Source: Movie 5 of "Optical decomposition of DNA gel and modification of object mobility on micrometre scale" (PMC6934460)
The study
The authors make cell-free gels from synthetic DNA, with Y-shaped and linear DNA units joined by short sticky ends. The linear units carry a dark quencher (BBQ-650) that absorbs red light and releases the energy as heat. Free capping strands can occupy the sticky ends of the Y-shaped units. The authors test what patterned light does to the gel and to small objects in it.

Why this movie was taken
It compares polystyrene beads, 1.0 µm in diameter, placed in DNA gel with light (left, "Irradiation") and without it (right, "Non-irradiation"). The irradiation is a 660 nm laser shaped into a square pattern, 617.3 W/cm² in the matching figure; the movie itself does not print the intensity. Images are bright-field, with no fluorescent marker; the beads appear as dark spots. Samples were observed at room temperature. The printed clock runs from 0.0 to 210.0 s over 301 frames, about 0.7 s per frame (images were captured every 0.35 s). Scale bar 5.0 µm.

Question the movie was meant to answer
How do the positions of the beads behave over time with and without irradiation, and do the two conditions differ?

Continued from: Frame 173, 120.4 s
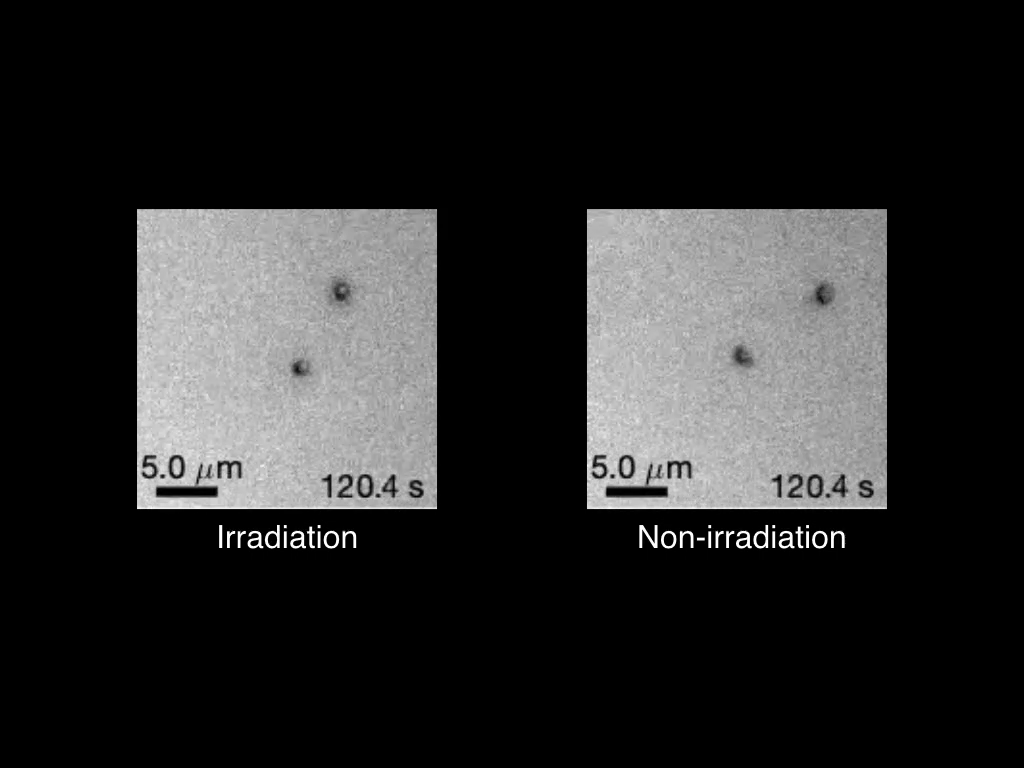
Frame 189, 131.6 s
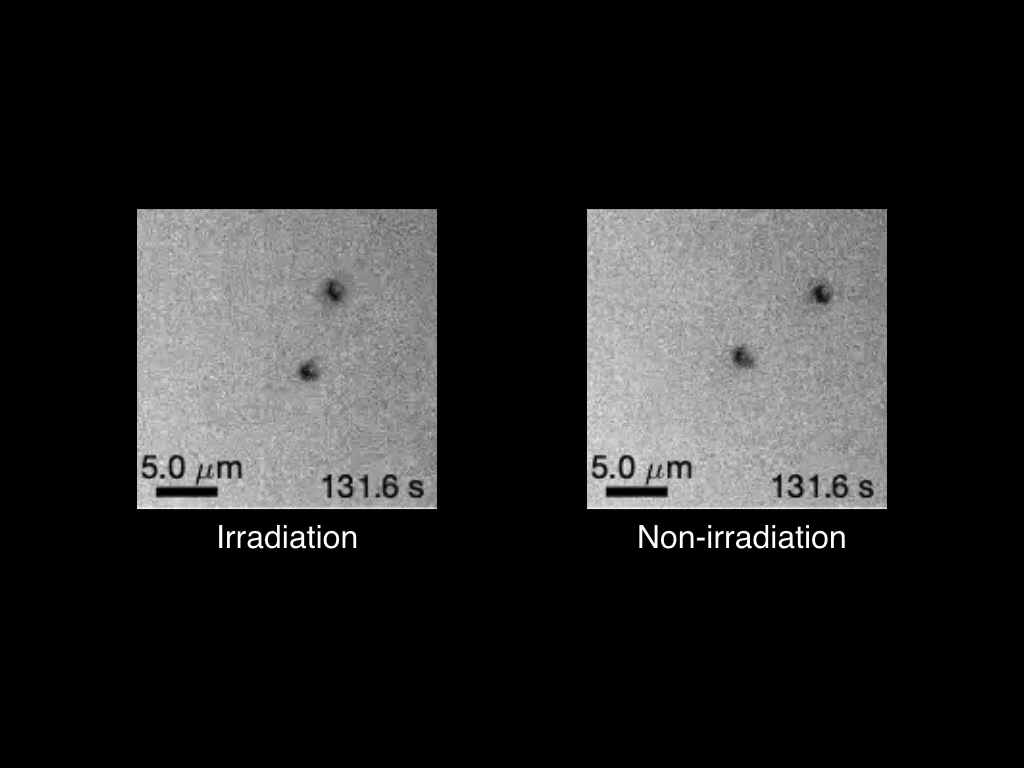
The heated gel now lets its beads travel further before turning back. The upper irradiated bead swings about 0.9 µm sideways by 123.9 s, then reverses and crosses about 1.3 µm back by 128.1 s, ending only 0.6 µm from its start. The lower bead takes smaller steps for a net 0.7 µm. Their spacing rises from about 7.1 to 8.0 µm at 126 s and returns, and the line joining them turns about 8° one way, then nearly 20° back. Steady attraction, contraction or one-way rotation cannot explain this.

The upper bead also pales near 126 s while its neighbour stays dark, consistent with separate movement along the optical axis. Steps over 1.4–2.1 s reach roughly a quarter to half of those expected in water, yet net travel over 11.2 s is about a seventh. Sticky-end links probably still limit longer travel, although two beads could retrace by chance. The non-irradiated beads stay within about 0.2 µm, as expected of an intact mesh.

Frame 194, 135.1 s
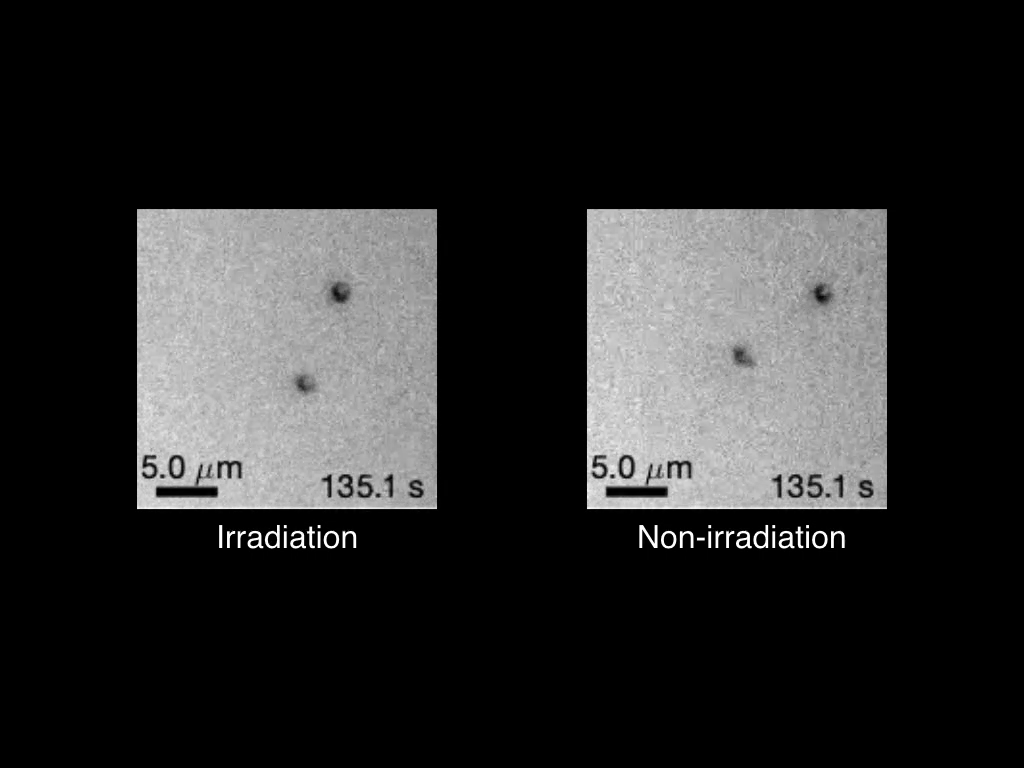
The heated gel is now letting a bead travel further without pulling it back. The lower irradiated bead rises by about 0.25 µm, then moves away from its neighbour in four successive steps, covering about 1.3 µm in 2.8 s with no recoil yet, where water would typically allow about 2.2 µm. The upper bead moves about 1 µm sideways by 133.7 s, then returns roughly half that distance. Their spacing opens from about 7.0 to 8.0 µm, close to its starting value, so no lasting attraction or contraction remains to be explained.

Net travel over 3.5 s is now about a fifth (upper bead) to nearly half (lower bead) of that expected in water, so the strong limit on longer travel I inferred at 131.6 s looks weaker. Sticky-end links around the lower bead are probably too sparse or short-lived to hold it elastically, leaving a viscous fluid, although local flow could also produce such a run. The non-irradiated beads stay within about 0.1 µm, as expected of an intact mesh.

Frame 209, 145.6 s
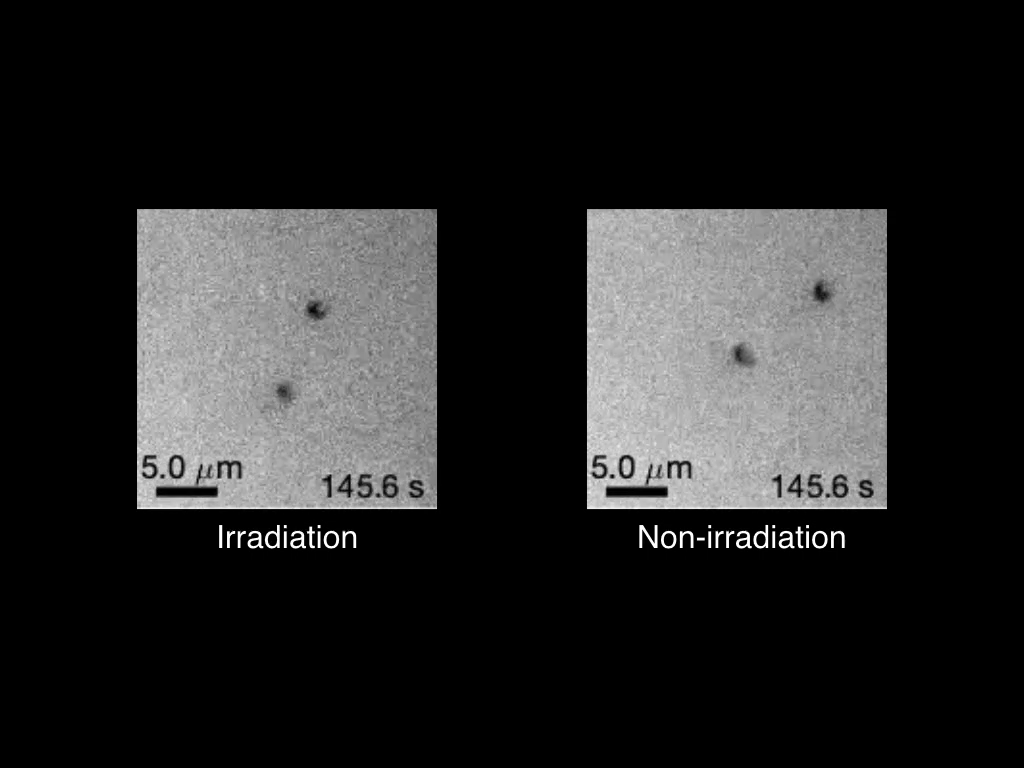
The heated gel now lets both beads travel micrometres from where they were. The upper irradiated bead ends about 2.4 µm away and the lower about 1.7 µm, roughly half and two-fifths of what water would typically allow in 10.5 s. This supports viscous fluid around both beads, so the persistent cage I inferred through 131.6 s no longer describes the gel. Their moment-to-moment steps suggest diffusion about fivefold (upper) and eightfold (lower) slower than in water.

Travel is uneven. The upper bead makes two successive jumps of nearly 1 µm by 137.9 s and covers most of its path by 140 s. It then wanders within a patch under 1 µm long before jumping about 1 µm in the last 0.7 s, a step close to what water would allow. Meanwhile the lower bead keeps moving sideways. Such bursts are expected of chance diffusion, though surviving DNA clusters could briefly hinder a bead.

Both end displaced in a similar direction, so local flow or drift may contribute. Yet their spacing varies between about 7.0 and 8.4 µm and the line joining them turns about 10° and returns, so shared transport cannot explain everything. Sticky-end links are probably now too sparse or short-lived to span the heated region. The non-irradiated beads stay within about 0.2 µm, still held by their mesh.

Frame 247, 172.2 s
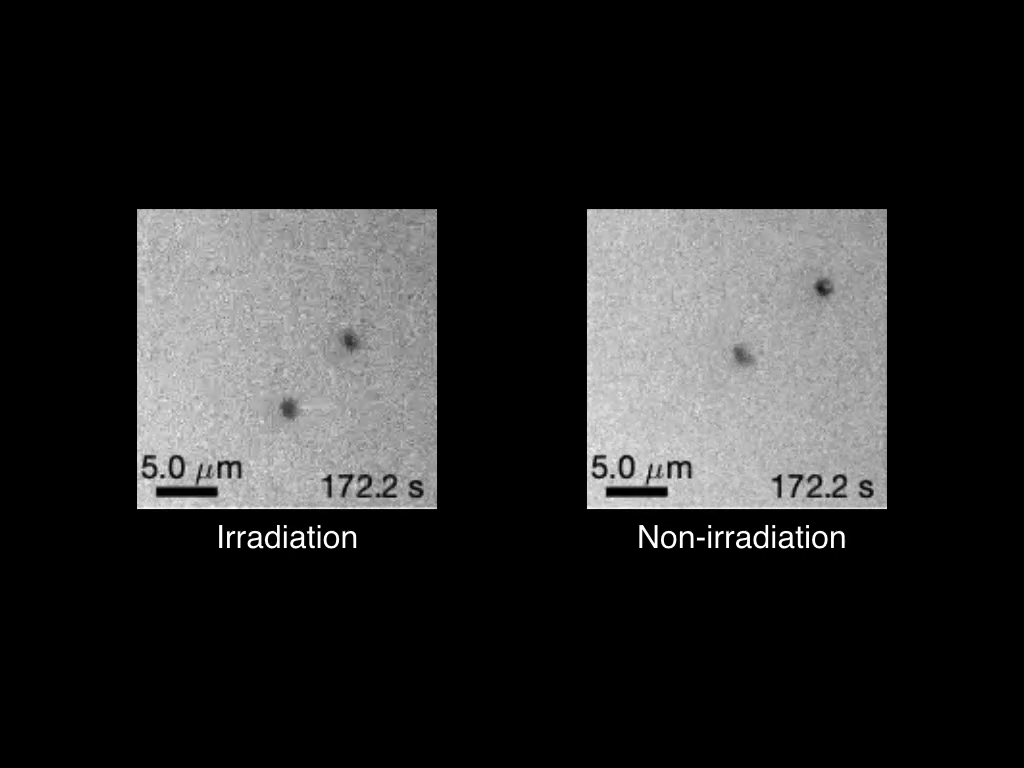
The heated gel now behaves as a viscous fluid around both irradiated beads, though the lower one still covers little ground. The upper bead travels about 2.4 µm sideways by 149.8 s, then drifts roughly 1 µm per 4–5 s. It next crosses 3 µm the opposite way between 163.1 and 168.0 s. Water would allow that distance, but its individual steps average under half of those in water, suggesting roughly sixfold slower diffusion. A run this straight in so viscous a fluid probably includes some directed push, such as local flow or thermophoresis.

The lower bead moves about 1.6 µm by 149.8 s, then stays within a patch about 1.4 by 1.1 µm for 22 s. Its steps have not shrunk from the previous interval, so it has not been recaught by a tight mesh. Steps of that size would usually spread it over a wider patch, so chance, a nearby surface or a loose pocket among surviving DNA clusters could all contribute. Both beads lose their bright-centred rings by about 155 s, consistent with movement along the optical axis.

Spacing falls to about 4.9 µm at 161 s and returns to 7.5 µm, while the line joining the beads swings by nearly 50°, which excludes shared drift or steady attraction as the sole cause. The non-irradiated beads stay within about 0.4 µm, partly through altered shading, still caged.

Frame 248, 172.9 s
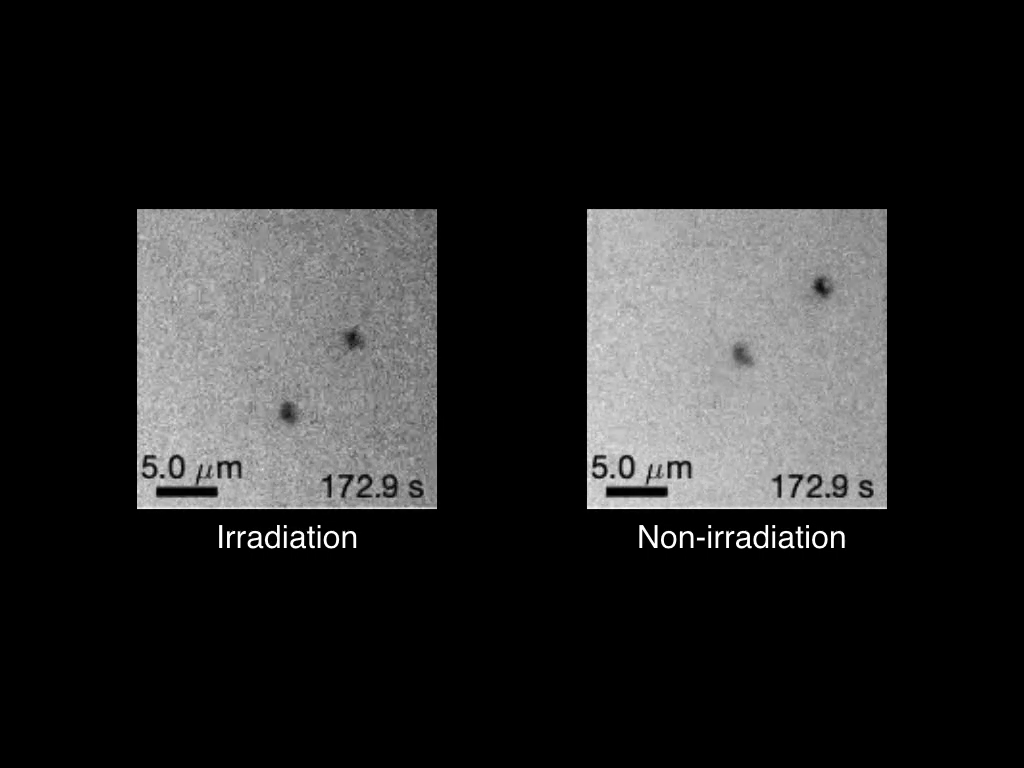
The heated gel changes little in this 0.7 s step. Both irradiated beads still move, but only by about 0.3 µm each, roughly a quarter of the 1.1 µm that water would typically allow. They shift in nearly opposite directions along the line joining them, so their spacing opens from about 7.5 to 8.0 µm. Shared flow or drift cannot produce that alone, and it gives no sign of attraction.

Each step is ordinary for the viscous fluid already inferred around both beads, and a single small one is common even in free diffusion. It therefore neither weakens that reading nor shows that the lower bead has left the small patch it has been exploring. Sticky-end links in the heated region probably remain sparse or short-lived. The irradiated field also dims briefly, so altered bead shading is not good evidence of axial movement here. The non-irradiated beads stay within about 0.1–0.2 µm, still held by their mesh.

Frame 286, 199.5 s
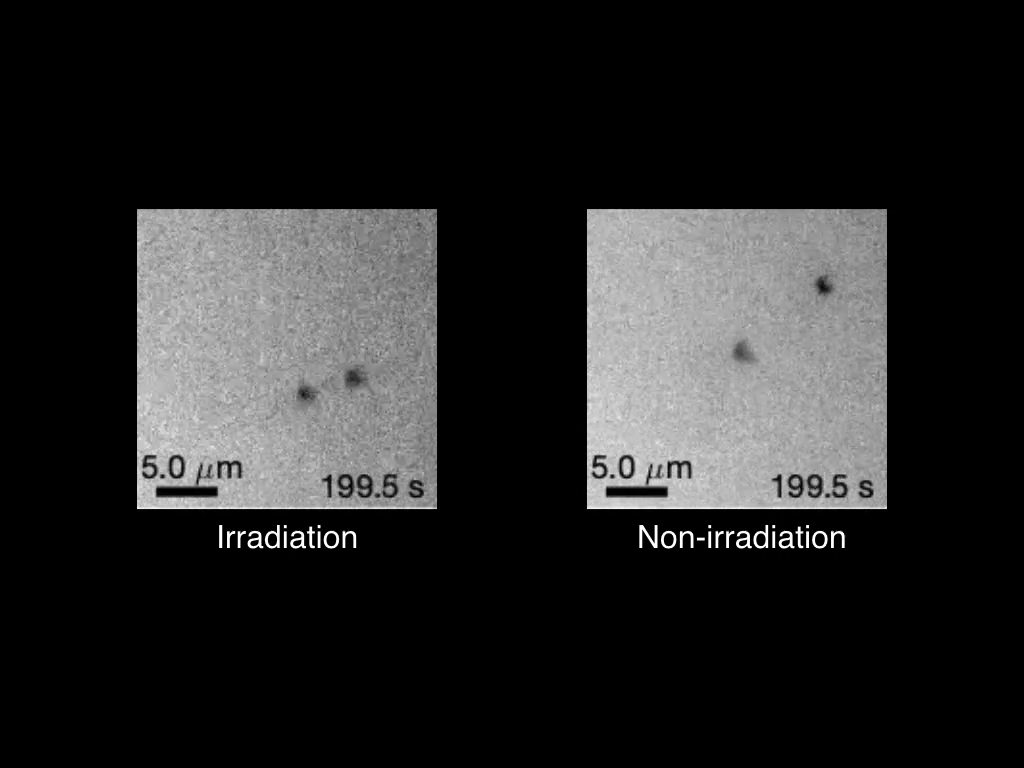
The heated gel now lets both irradiated beads roam, so the lower one has left the small patch I described at 172.2 s. It shifts sideways by about 2.7 µm until about 192 s, then turns back, ending 2.1 µm from its start. A surface bond or lasting trap therefore looks unlikely; its earlier lingering may have been chance or a DNA cluster that has since loosened. The upper bead travels farther, swinging about 2.5 µm one way by 181 s and over 3 µm back by 190 s. Their moment-to-moment steps suggest diffusion roughly fourfold (upper) and sixfold (lower) slower than in water, fitting a viscous fluid of unlinked DNA units and small clusters.

The beads close from about 9.2 µm apart at 182 s to 4.2 µm, while the line joining them swings by over 50° between 190.4 and 199.5 s. Chance diffusion could produce this approach; heat-driven flow or a weak optical pull cannot be excluded. The non-irradiated beads stay within about 0.3 µm, still caged.

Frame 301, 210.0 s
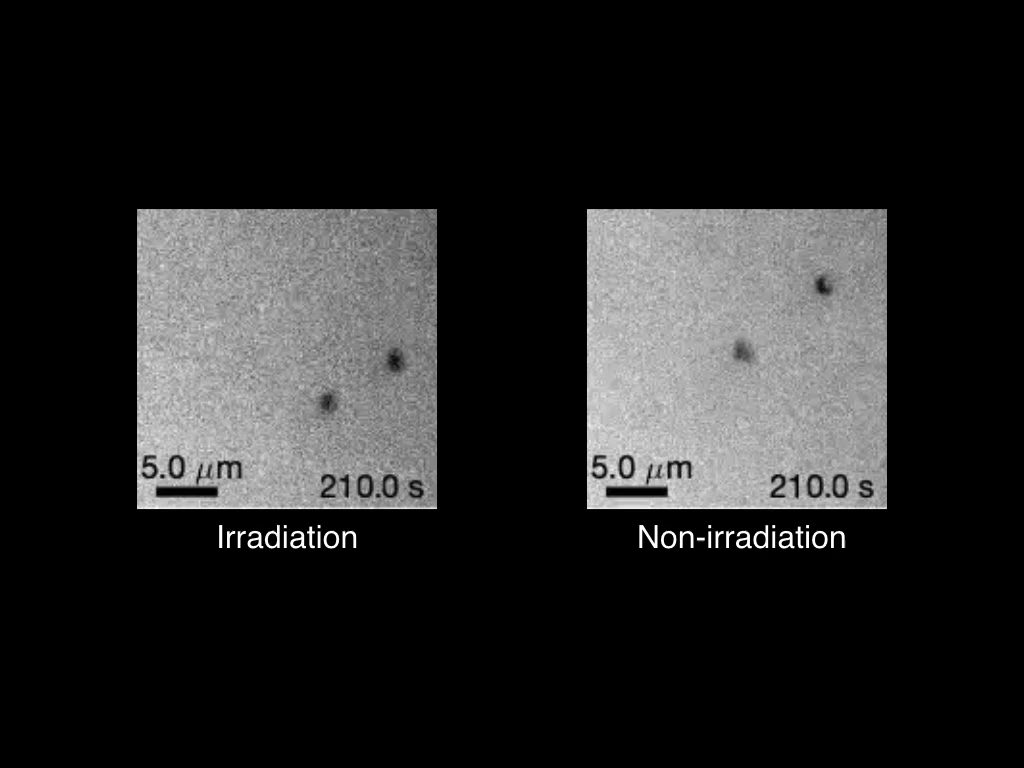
The heated gel ends as a fluid in which its two beads drift apart again. The upper irradiated bead travels about 3.6 µm and the lower about 1.9 µm, where water would allow roughly 4 µm in 10.5 s. Their spacing reopens from 4.2 to 6.5 µm, so the approach I noted at 199.5 s shows no lasting attraction or optical pull. The lower bead hesitates, then jumps about 1.7 µm between 204.4 and 206.5 s. Its steps now suggest diffusion four- to fivefold slower than in water, like the upper bead's, so any remaining difference in their surroundings is small. Both shift toward the same side, so some flow remains possible.

The non-irradiated beads stay within about 0.1 µm, still caged. Micrometre-scale heating settles in well under a second, so the minutes-long loosening probably reflects gradual loss of sticky-end links, perhaps as capping strands occupy freed Y-unit ends. Two beads without visible DNA cannot confirm that mechanism.

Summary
The gel is a cell-free DNA network whose Y-shaped and linear units pair through short sticky ends. The BBQ-650 quencher turns 660 nm light into heat, which should open these junctions; free capping strands probably then occupy Y-unit ends and block re-linking. The DNA itself is invisible, so the beads report the network's state.

Until about 30 s, the irradiated gel held its beads almost as firmly as the non-irradiated gel. From then to about 75 s it crept, turning the line between the beads by a few degrees while they jostled little more than the non-irradiated ones. From about 80 s their jostling grew steadily, a sign of softening. The first large jump came near 120 s, swings of about 1 µm followed by 131.6 s, and micrometre travel by 145.6 s. The upper bead then roamed, while the lower one lingered in a small patch until after 172 s. By 210 s both diffused roughly four- to fivefold slower than in water, in a probably viscous fluid of unlinked units and clusters. Non-irradiated beads stayed caged throughout.

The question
The two conditions clearly differ. Irradiated beads progress from confinement to wandering, ending about 6.3 µm (upper) and 5.1 µm (lower) from their starts. Their steps per 0.7 s grow from about 0.1 µm or less to about 0.5 µm, while those of the non-irradiated beads do not grow. Spacing varies between roughly 4 and 9 µm, and the line joining them swings widely, so shared drift cannot explain the motion. Non-irradiated beads end only about 1.3 and 1.0 µm away, mostly by shifting together, with spacing changed by about 0.2–0.3 µm. Frames at 0.0, 91.7, 119.0, 145.6 and 210.0 s show this.

The movie answers the question clearly for these beads, but each condition has only two. It supports fluidisation without proving sticky-end melting or capping. Both irradiated beads end displaced to the same side, and the upper one keeps its direction for a few seconds at a time late on, so flow or thermophoresis may add to diffusion.

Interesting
First, fluidisation lags irradiation: jostling rises from about 80 s and free wandering takes over two minutes, although local heating should settle in under a second. Slow capping or gradual loss of links until the network no longer spans the region could explain it. In a companion movie of this study, single beads pass 2 µm from their start at about 74 s under 851.7 W/cm² and 51 s under 1384.1 W/cm², against about 129 s here, so the lag probably shortens with intensity. The lag is clear if the laser was on from 0.0 s; the cause is a guess. Vary capping-strand concentration, and omit caps or quencher, while tracking many beads.

Second, light may carry beads as well as release them. In the companion movie the bead under 851.7 W/cm² glides about 7 µm in a nearly straight path between 28 and 112 s with little jostling, which is not diffusion. Gel flow, thermophoresis or optical force could do this; elsewhere, laser heating moves microbeads by thermophoresis and convection (PMC7644619). My confidence that the glide is directed is high; its cause is unknown. Map many beads across the lit square and its edge.

Third, the lower bead stayed within about 1.4 by 1.1 µm from 149.8 to 172.2 s while its neighbour crossed 3 µm. Its steps did not shrink, so surviving DNA clusters, a nearby surface or chance could explain this. My confidence is low. Label the DNA and track beads in three dimensions.

Fourth, the non-irradiated pair shifted together by about 1 µm over 210 s. Stage drift is likeliest, with slow gel creep possible; the shift is fairly certain, its cause is not. Track beads fixed to the glass alongside gel beads.

